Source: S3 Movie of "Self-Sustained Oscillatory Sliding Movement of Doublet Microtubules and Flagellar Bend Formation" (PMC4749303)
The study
The author strips bull spermatozoa of their plasma membrane and midpiece mitochondrial sheath with Triton X-100 and dithiothreitol, then adds ATP, to study how sliding between doublet microtubules relates to flagellar bending. Earlier work with these models showed that fibers, made of doublet microtubules bound to outer dense fibers, can be pushed out of the flagellum and form loops at the midpiece.

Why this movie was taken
It follows fibers in one sperm model, in which two fibers with a strophoid (looped) curve are studied. It appears to be the same spermatozoon as in S2 Movie, filmed about 5 min later (matching Fig 2B). Phase contrast, 100x objective, no fluorescent marker; single panel. Free Ca2+ was 10^-9 M in the matching figure; the standard reactivation solution contains 5 mM ATP. The camera recorded 60 images per second, but the interval between frames of this file is not stated. No clock or scale bar is visible.

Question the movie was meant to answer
How, if at all, do the fibers and the flagellum change in position or shape over time in the presence of ATP?

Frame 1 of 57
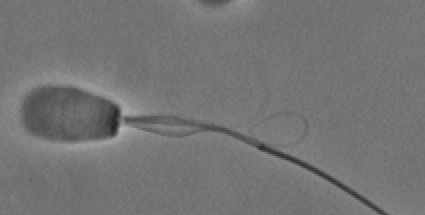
This is a demembranated bull sperm, reduced to its head and the flagellar machinery. Its axoneme normally has nine doublet microtubules around a central pair, each doublet partnered with an outer dense fiber anchored at the neck. Dynein arms on one doublet hydrolyze ATP and push its neighbor along; because the doublets are tied together and held at the base, that sliding normally becomes bending. Here detergent and DTT have removed the membrane and mitochondrial sheath, so midpiece fibers are less confined and sliding can drive them out sideways. With Ca2+ very low (10^-9 M in the matching figure), the movie asks whether the escaped fibers and the flagellum still move on ATP.

The midpiece has already partly come apart: behind the neck its bundle splits into strands that bow apart and rejoin farther down. Beyond that, a very thin fiber forms an open loop beside the flagellum, and a fainter curved strand extends away from it, probably part of the same fiber or the second one. The loop lies near the point where the shaft turns abruptly denser, probably the annulus, where the still-sheathed principal piece begins. The flagellum holds a gentle curve, but a single frame cannot show whether dynein is actively sliding anything.

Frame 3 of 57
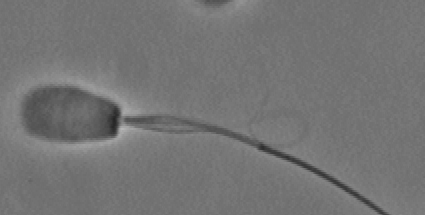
The splayed midpiece is moving while the head, the presumed annulus and the sheathed principal piece stay almost still, so the change arises within the exposed bundle and is not drift of the whole cell. The strand that bowed away on the concave side flattens progressively toward its partners, and the kink where they rejoin relaxes into one smooth arc.

A strand held at both ends bows when it has more length than the gap it spans. Its flattening therefore suggests that the excess was taken up by doublets sliding back along their neighbors, with the shaft's curvature changing alongside. Dynein working on ATP could drive this, but elastic recoil of the outer dense fibers after dynein lets go, or the bundle rolling so the split is seen edge-on, could look similar.

The escaped loop keeps nearly the same size and place; its fading probably means it tilted or lifted out of focus, not that it was drawn back in.

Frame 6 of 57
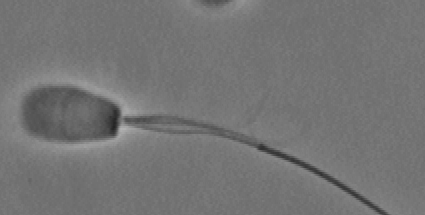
The midpiece bundle is still rearranging between two nearly fixed ends, the head-neck junction and the presumed annulus. The bowed strand on the concave side now stays separate farther along, so its meeting point with its partners shifts toward the annulus, and the shaft beyond becomes broader, paler and faintly double. This weakens my earlier idea that sliding back had taken up the strand's excess length: the slack may instead have moved distally as the fibers shifted along one another. ATP-driven dynein sliding could do this in a bundle without its mitochondrial sheath, but a slight roll of the bundle would also expose the strands differently.

The escaped loop fades progressively, first along its rounded part and then where its near limb meets the shaft, leaving only the outlying oblique arm. The flagellum stays sharp, so the fiber itself probably swung out of the focal plane. Its disappearance is not evidence of retraction. The sheathed principal piece shows no clear bending.

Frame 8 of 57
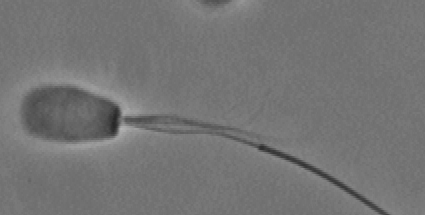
A group of fibers is now peeling away from the distal midpiece on the convex side of the bend. The broad, faintly double shaft of the last note opens step by step into two separate lines: a thin one still runs into the presumed annulus, while the other arches outward and fades beside it instead of visibly entering it. The arching fibers are probably the foot of the escaped loop, still continuous with the bundle toward the neck.

The head outline, annulus and sheathed principal piece hold still, so a roll of the whole sperm is unlikely, though local twisting could still help expose the gap. Dynein pushing these fibers lengthwise against their neighbors would give them excess length, which can escape sideways where the mitochondrial sheath is gone; elastic buckling could contribute.

The outlying arm persists, and a fainter parallel line appears on its headward side, perhaps another limb of the loop or the second fiber coming into focus. This supports my view that the loop had not retracted.

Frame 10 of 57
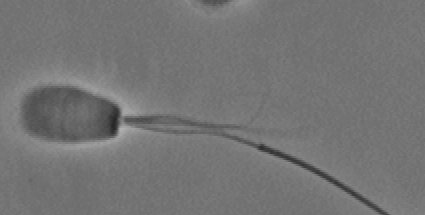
The escaped fibers are swinging away from the flagellum in a steady outward movement. In the last note they arched along the shaft toward the annulus. They now straighten and run almost directly on from the proximal midpiece, so the gap on the convex side widens and the fork is easier to see. The remaining thin bundle still enters an unmoved annulus, and the part of the sheathed principal piece in view keeps its curve.

The oblique arm does not travel with them: it has held its place beside the head and annulus since the movie began, and the escaped fiber's sharp end has swung out to meet its base. Part of a fiber is therefore probably stuck to the glass there. Faint lines now appear headward of the arm, so it may be one limb of a second loop, while a blurred limb continuing outward belongs to the loop near the annulus.

Dynein sliding among the few doublets within the free fibers could reverse their curvature; elastic straightening of outer dense fibers could do so too.

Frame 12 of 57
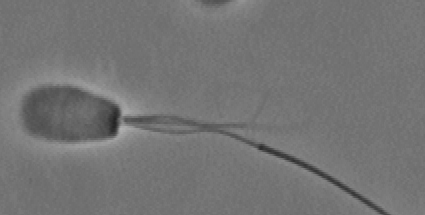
The fibers keep swinging outward, and the midpiece strands behind them are now shifting too. The sharp part of the escaped fiber turns slightly farther from the flagellum, while the concave-side strand starts to bow out again, recovering less than half of the bow it lost at the start. The two strands had run side by side toward the fork. They now converge and appear to touch or cross, enclosing a lens-shaped gap behind the neck. The escaped fiber may therefore continue from the concave-side strand, not the convex-side one as I assumed, but overlap at the meeting point hides which strand goes where.

Having flattened and then begun to bow again, the strand fits back-and-forth dynein sliding better than a single elastic recoil, though local twisting could imitate it.

The oblique arm still does not move. A faint limb stands headward of it, between the arm and the midpiece, which supports a second loop of fiber there. The annulus and the visible principal piece remain still, so the moving part is the free fiber and the exposed bundle.

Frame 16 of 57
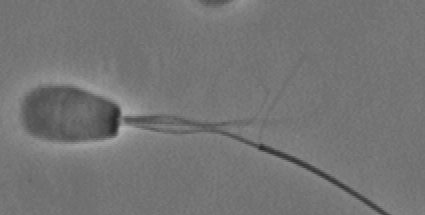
Two loops of escaped fiber are growing together. Beyond the fork, a long arm separates from the stationary oblique arm, which it had overlapped, and extends outward beside it. Its faint foot crosses the fork to the shaft at the annulus. With the blurred limb that continues from the escaped fiber, this arm frames a loop on the side away from the head, although the outer turn is barely visible. Headward of the stationary arm, a second faint loop rises from the arm's tip and returns toward the midpiece; the apparent hook is the start of this loop. Its top climbs steadily during the interval. The two lie on opposite sides of the stuck segment, probably one loop for each fiber.

The escaped fiber itself curves slightly farther from the flagellum. Growth of both loops at once suggests that doublets are sliding lengthwise and feeding fiber into them. The foot at the annulus makes the sheathed flagellum a possible source of the extra length in one loop. Some of the growth may be fiber turning into the focal plane. The visible principal piece does not bend.

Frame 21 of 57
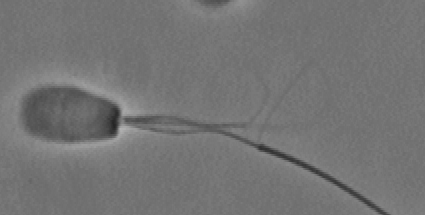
The two loops reach their greatest size and the escaped fiber starts to turn back. The loop beyond the fork now rises about one head length above the annulus, and its outline is roughly half as long again as that of the opening loop, as far as a tilted loop can be measured. One fiber runs outward, turns back, crosses itself and returns to the annulus, a strophoid course. The headward loop is also at its widest, as a faint arch between the stationary arm and the midpiece. Two fibers enlarging together suggest a shared drive or a mechanical link.

Around the middle of the interval the long arm stands steepest, close beside the stationary arm, and then leans away from the head, which opens the gap between them. The escaped fiber meanwhile unbends from its outward curve and lies nearly straight.

Bending followed by unbending favors repeated dynein activity over simple relaxation, though passive motion remains possible. The annulus stays put, and the visible principal piece shows no bend on the scale of the loops.

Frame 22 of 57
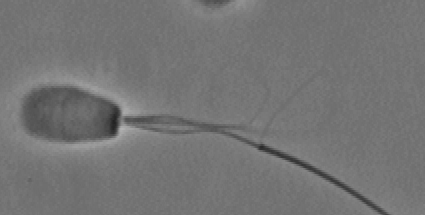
The escaped fiber continues the return toward the flagellum that began while it was unbending. Nearly straight a moment ago, it now dips toward the shaft near its end, and the gap at the fork narrows. The blurred limb beyond it becomes harder to see, probably because it tilted out of focus.

The loop's long arm changes with it. Its foot stays at the annulus while its outer part leans farther from the head, by about a tenth of a head length, giving the arm a clearer curve. The stationary arm and the headward loop rising from its tip hold their places. Because one limb moves beside another that does not, drift of the whole cell cannot explain the change.

Dynein sliding among the doublets inside a fiber could bend it this way, with the annulus attachment turning part of that motion into rotation of the arm. Elastic recoil or tilting could contribute. The visible principal piece does not follow.

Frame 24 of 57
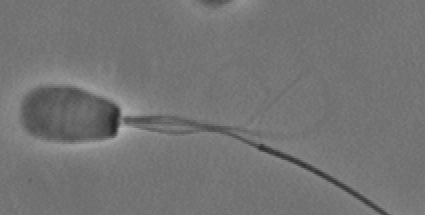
The escaped fiber now shows most of a closed loop. Beyond its sharp portion, the fiber continues as a blurred limb running outward, rounds a wide turn and meets the tip of the long arm, which comes back toward the fork. This clearer view of the outer turn confirms a strophoid course in which one fiber curves round and crosses itself near the fork. The long arm straightens and its lower part moves headward, reversing the lean of the last note, until it nearly meets the stationary arm. A short foot still bridges the fork to the shaft beside the annulus, so the attachment there appears to hold even though the arm above it has faded.

The headward loop stays faintly visible as a separate arch rising from the tip of the stationary arm, so two fibers can be told apart, one on each side of that fixed segment.

The sharp fiber dips further toward the shaft while the visible principal piece keeps its curve. Dynein-driven sliding within the fiber could redistribute its curvature this way, but rotation of the loop through the focal plane could contribute.

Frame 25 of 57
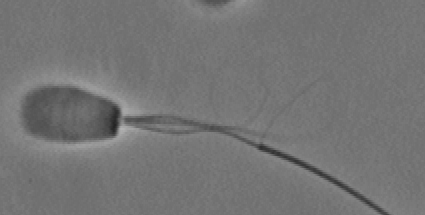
The loop beyond the fork springs back away from the head, all within one frame interval. The long arm shifts by about a fifth of a head length and regains a smooth curve, with its foot running down to the shaft at the annulus. This uncovers the stationary arm, which the long arm had nearly overlapped; that segment and the headward loop rising from its tip have not moved. The wide outer turn and the blurred limb leading to it become fainter, probably by tilting out of the focal plane.

The midpiece strands, annulus and visible principal piece barely change, so the motion belongs to this one loop. Lean, straightening and renewed lean suggest an oscillation, which would fit dynein sliding that alternates among the few doublets of a fiber and is hard to explain by one elastic recoil. Rocking or thermal wobble of such a thin loop could still contribute. That only one loop makes this jump shows the two need not share every quick movement.

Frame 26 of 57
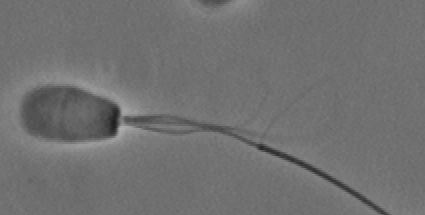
The loop beyond the fork is almost at rest after its rapid spring-back. The long arm moves hardly at all, keeping its foot at the annulus and its smooth lean away from the head. The stationary arm is where it has always been. The headward loop is harder to see, but this one frame is slightly darker overall, so its fading says nothing about unbending.

The midpiece strands, annulus and visible principal piece keep their positions, and the head does not roll. A large jump followed by near rest suggests uneven movement of the loop. Intermittent dynein sliding could produce this, as could a passive loop snapping between two favored shapes; this interval alone does not separate them.

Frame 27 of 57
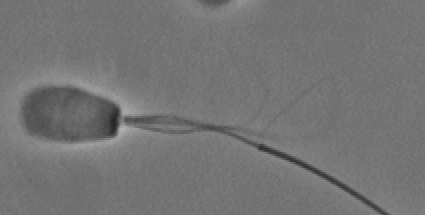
The loop remains nearly still for a second interval. The long arm keeps its lean away from the head over most of its length; only its lowest part becomes straighter, as the foot's crossing of the fork shifts slightly headward. A faint foot still links it to the shaft beside the annulus, so there is no sign of detachment. The stationary arm and the headward loop above it regain their earlier clarity without having moved, as the darker frame passes.

The small straightening near the foot could come from dynein sliding doublets within the fiber, or from a slight rotation of the loop, and is too small to tell apart. The midpiece strands, annulus and visible principal piece again do not follow. The pause itself is informative: the fiber's larger movements come in bursts separated by quiet intervals.

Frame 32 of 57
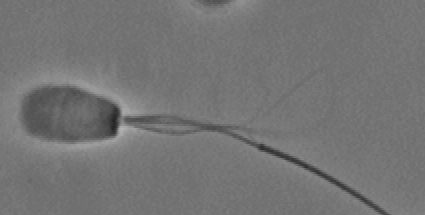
The loop beyond the fork moves headward again, this time gradually. The long arm drifts back over the whole interval, by about a sixth of a head length, and straightens until its lower end lies close to the stationary arm. A faint outer turn and blurred outgoing limb are visible, so much of the strophoid outline can be followed. The top of this loop now stands lower than when the loop was largest. The headward loop is sinking as well: its limb leaves the fixed arm's tip at a sharper angle, which gives the impression of a tightening elbow, while the arm itself stays in place.

A second pass through a similar straight, headward state makes repeated motion of the fiber more convincing than a single recoil. Alternating dynein sliding among its few doublets is a probable cause, although rocking of the loop could also recur. That both loops are now lower suggests the two fibers are beginning to shorten together. The midpiece strands, annulus and visible principal piece scarcely move.

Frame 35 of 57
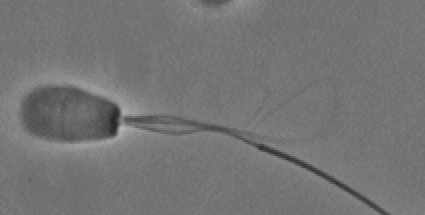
The escaped fiber is bending back toward the flagellum, continuing its return, while its loop leans away from the head again. The sharp fiber leaves the midpiece almost straight, then slopes progressively toward the shaft, narrowing the fork. Its blurred outgoing limb follows, sagging before it rises into the wide outer turn. The long arm swings outward and its far end changes from a pointed corner to a rounded bend, so curvature is spread more evenly around the turn.

The headward loop keeps sinking, and its limb folds more sharply at the tip of the stationary arm, which is clear again now that the long arm has moved off it. The two loops thus lose height at the same time, yet only the outer one swings. This fits two fibers that share a slow change in length while each free part also bends on its own.

Dynein sliding within each fiber could do both; rocking of the loop could contribute to the swing. The annulus and visible principal piece still do not follow.

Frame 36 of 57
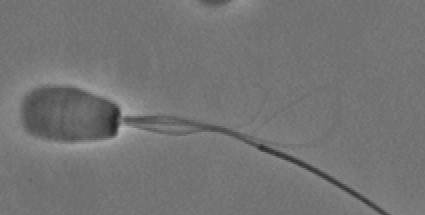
The escaped fiber completes its return, folding back against the flagellum within one frame interval. It had stood off as a fork; now it lies almost along the shaft as far as the annulus, then turns away, so its bend has sharpened and sits farther from the head. Its outgoing limb, blurred before, is now a thin continuous line that runs level and then rises toward the faint outer turn. The fiber can be followed running out, curving round and coming back as the long arm.

The long arm leans farther from the head in the same step, by about a tenth of a head length, so the whole outer loop shifts while the stationary arm and the headward loop do not. The base of the stationary arm curves headward toward the shaft, which fits a second fiber joining nearer the neck.

A bend that moves outward along the fiber fits dynein sliding among its few doublets, though tilting into focus accounts for some of the clearer outline. The midpiece strands, annulus and visible principal piece stay put.

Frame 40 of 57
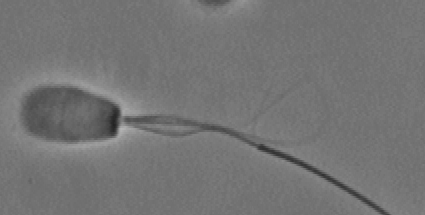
The midpiece is returning to its opening arrangement while both loops shrink. Now that the fork has closed, the concave-side strand bows out again to about its original depth by the end of the interval. The headward loop sinks further and its top flattens, and the outer loop becomes lower. The strand's slack grows as the loops lose length, as if fiber were being traded between midpiece and loops; sliding of doublets in the opposite direction would do this.

The quicker swing continues on top. The long arm first leans farther away with its foot reaching the shaft at the annulus. Then, within one frame interval, it stands steeper and jumps headward by roughly a quarter of a head length, overlapping the stationary arm and narrowing the loop. Similar headward states have recurred every six to eight frames since the loops were largest, which makes a repeated oscillation more likely than random wobble; the unstated frame interval prevents giving a rate. Dynein sliding that alternates among a fiber's few doublets is the probable motor. The annulus and visible principal piece do not bend with it.

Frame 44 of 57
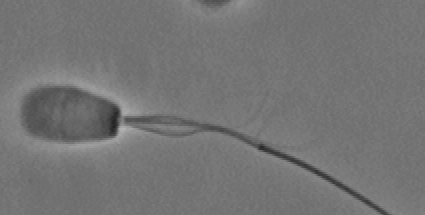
Both loops keep shrinking, and the outer one reverses twice as it does so. The long arm first leaves its headward state and leans away, uncovering the stationary arm; for a moment the outer loop is sharply outlined, smaller and rounder than before. Its far edge then draws back toward the flagellum while the long arm steepens and swings headward again, until it runs nearly parallel to the stationary arm. By the end its outer part and wide turn have almost vanished, probably out of focus. The headward loop now has a flat, low top running from the tip of the stationary arm.

This headward return comes only about three frames after the last, so the swing is less regular than it looked, or too fast for these frames to follow. Repeated reversals still favor dynein sliding within the fiber, but passive rocking regains some weight. The two arms approach because only the long arm moves. The midpiece strand keeps its recovered bow, and the annulus and visible principal piece show no matching bend.

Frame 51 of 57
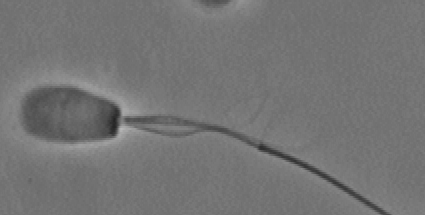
The headward loop closes down almost completely, and the outer loop stays small and mostly out of focus. Early in the interval the headward fiber forms a small closed outline: it leaves the tip of the stationary arm, runs back toward the neck, turns and comes down near the midpiece. Its top then sinks toward the shaft. The stationary arm remains the clearest line because it alone has not moved, so its persistence does not show that the outer loop is being held headward.

The outer loop's foot remains as a stub at the annulus, with the long arm above it only a faint blur, and its outgoing limb appears briefly beside the shaft. These are the expected parts of a smaller, tilted loop still anchored there.

Loss of height in both loops continues the shared shortening, and doublets sliding back along one another could take up the fiber; tilting explains part of the fading of the outer loop. The midpiece strand stays fully bowed. The visible principal piece shifts sideways by only a small fraction of its own thickness, far less than the loops move.

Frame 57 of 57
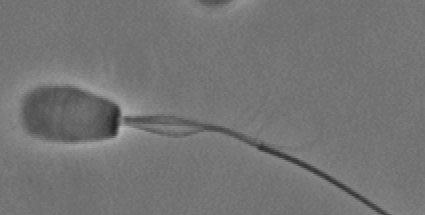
The two loops end the movie small and low, near the state in which they began. The headward loop sinks until only the stationary arm and a short, faint line beside it remain. The outer loop survives as a blurred low arch: its foot lengthens from the annulus and runs beside the stationary arm, and at the end its outgoing limb reappears, running out from near the annulus and rising toward the turn. The arm nearer the neck has not changed shape or place; its base, curving headward toward the midpiece, is simply clearer in some frames than in others.

The midpiece strand keeps its deep bow and the fork stays closed, so the bundle too resembles its opening form. Fibers, fork and bundle have therefore gone through one slow cycle of extension and return, with quicker swings of the outer loop on top. Dynein sliding of doublets out and back is the probable motor, but elastic return and rocking through focus are not excluded. The part of the principal piece in view shows no bend matching that motion.

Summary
In this demembranated sperm, dynein arms can use ATP to slide doublets along one another. With the mitochondrial sheath gone, two fibers, expected to be doublets bound to outer dense fibers, have escaped the midpiece as loops. One loop runs out from the midpiece, turns and comes back to the annulus; the other lies headward of it. Between them a short fiber segment never moves and is probably stuck to the glass. Both loops go through one slow cycle. At frame 1 the outer loop is small, the concave midpiece strand is bowed and there is no fork. The strand flattens within two frames, the escaped fiber peels off (frames 6–12), and both loops grow until about frames 18–24, when the outer one stands about one head length above the annulus. They then sink together; the fork closes in a step at frames 35–36, the strand regains its bow by about frame 40, and by frames 54–57 the loops are low again. On top of this cycle, the outer loop repeatedly leans headward and back (near frames 18, 24, 32, 40 and 44), sometimes within one frame. Head and annulus stay still, and the principal piece in view sways only slightly. Real times cannot be given because the frame interval is unstated.

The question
The movie answers this for the fibers. They extend, change curvature and return: compare frames 1, 18, 28, 42 and 56. The two loops grow and shrink nearly in step, and the midpiece bundle flattens, forks and bows again over the same cycle. The proximal principal piece shows no matching bend; the rest of the flagellum lies outside the view. Alternating sliding of doublets is the probable cause, but the movie does not prove that dynein drives it: no ATP-free or dynein-inhibited sperm is shown, loops can tilt, and limbs often leave focus. Whether the quick lean of the outer loop is regular is not settled: headward states come six to eight frames apart until frame 40, and the next comes sooner.

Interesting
1. The two loops rise and fall together although each fiber bends separately, while the midpiece strand is most bowed when the loops are small. One sliding cycle may pass fiber length between bundle and loops. I am fairly sure of the shared timing, less sure of the exchange, since one cycle was recorded. Longer recordings at a known frame rate, with ATP varied or dynein inhibited, would test it.

2. The outer loop keeps a foot at the annulus, so some of its length may come from doublets sliding inside the sheathed principal piece, which could be active without bending much. It could instead be passive and the sliding confined to the midpiece. My confidence in the foot is moderate, in its role low. In another movie of this study (S5) a model sperm bends its whole flagellum, so a still flagellum is not general. Marking points along the fiber, or severing it by laser at the annulus, would show where the length comes from.

3. Only the outer loop makes the quick headward jumps, although both share the slow cycle. Its doublets may switch sliding direction on their own; small groups of doublets, and even single ones, from sea urchin sperm generate oscillating force (PMC10310797). A pinned, buckled fiber snapping between two shapes is an alternative. Three-dimensional high-speed imaging with and without ATP would separate these.

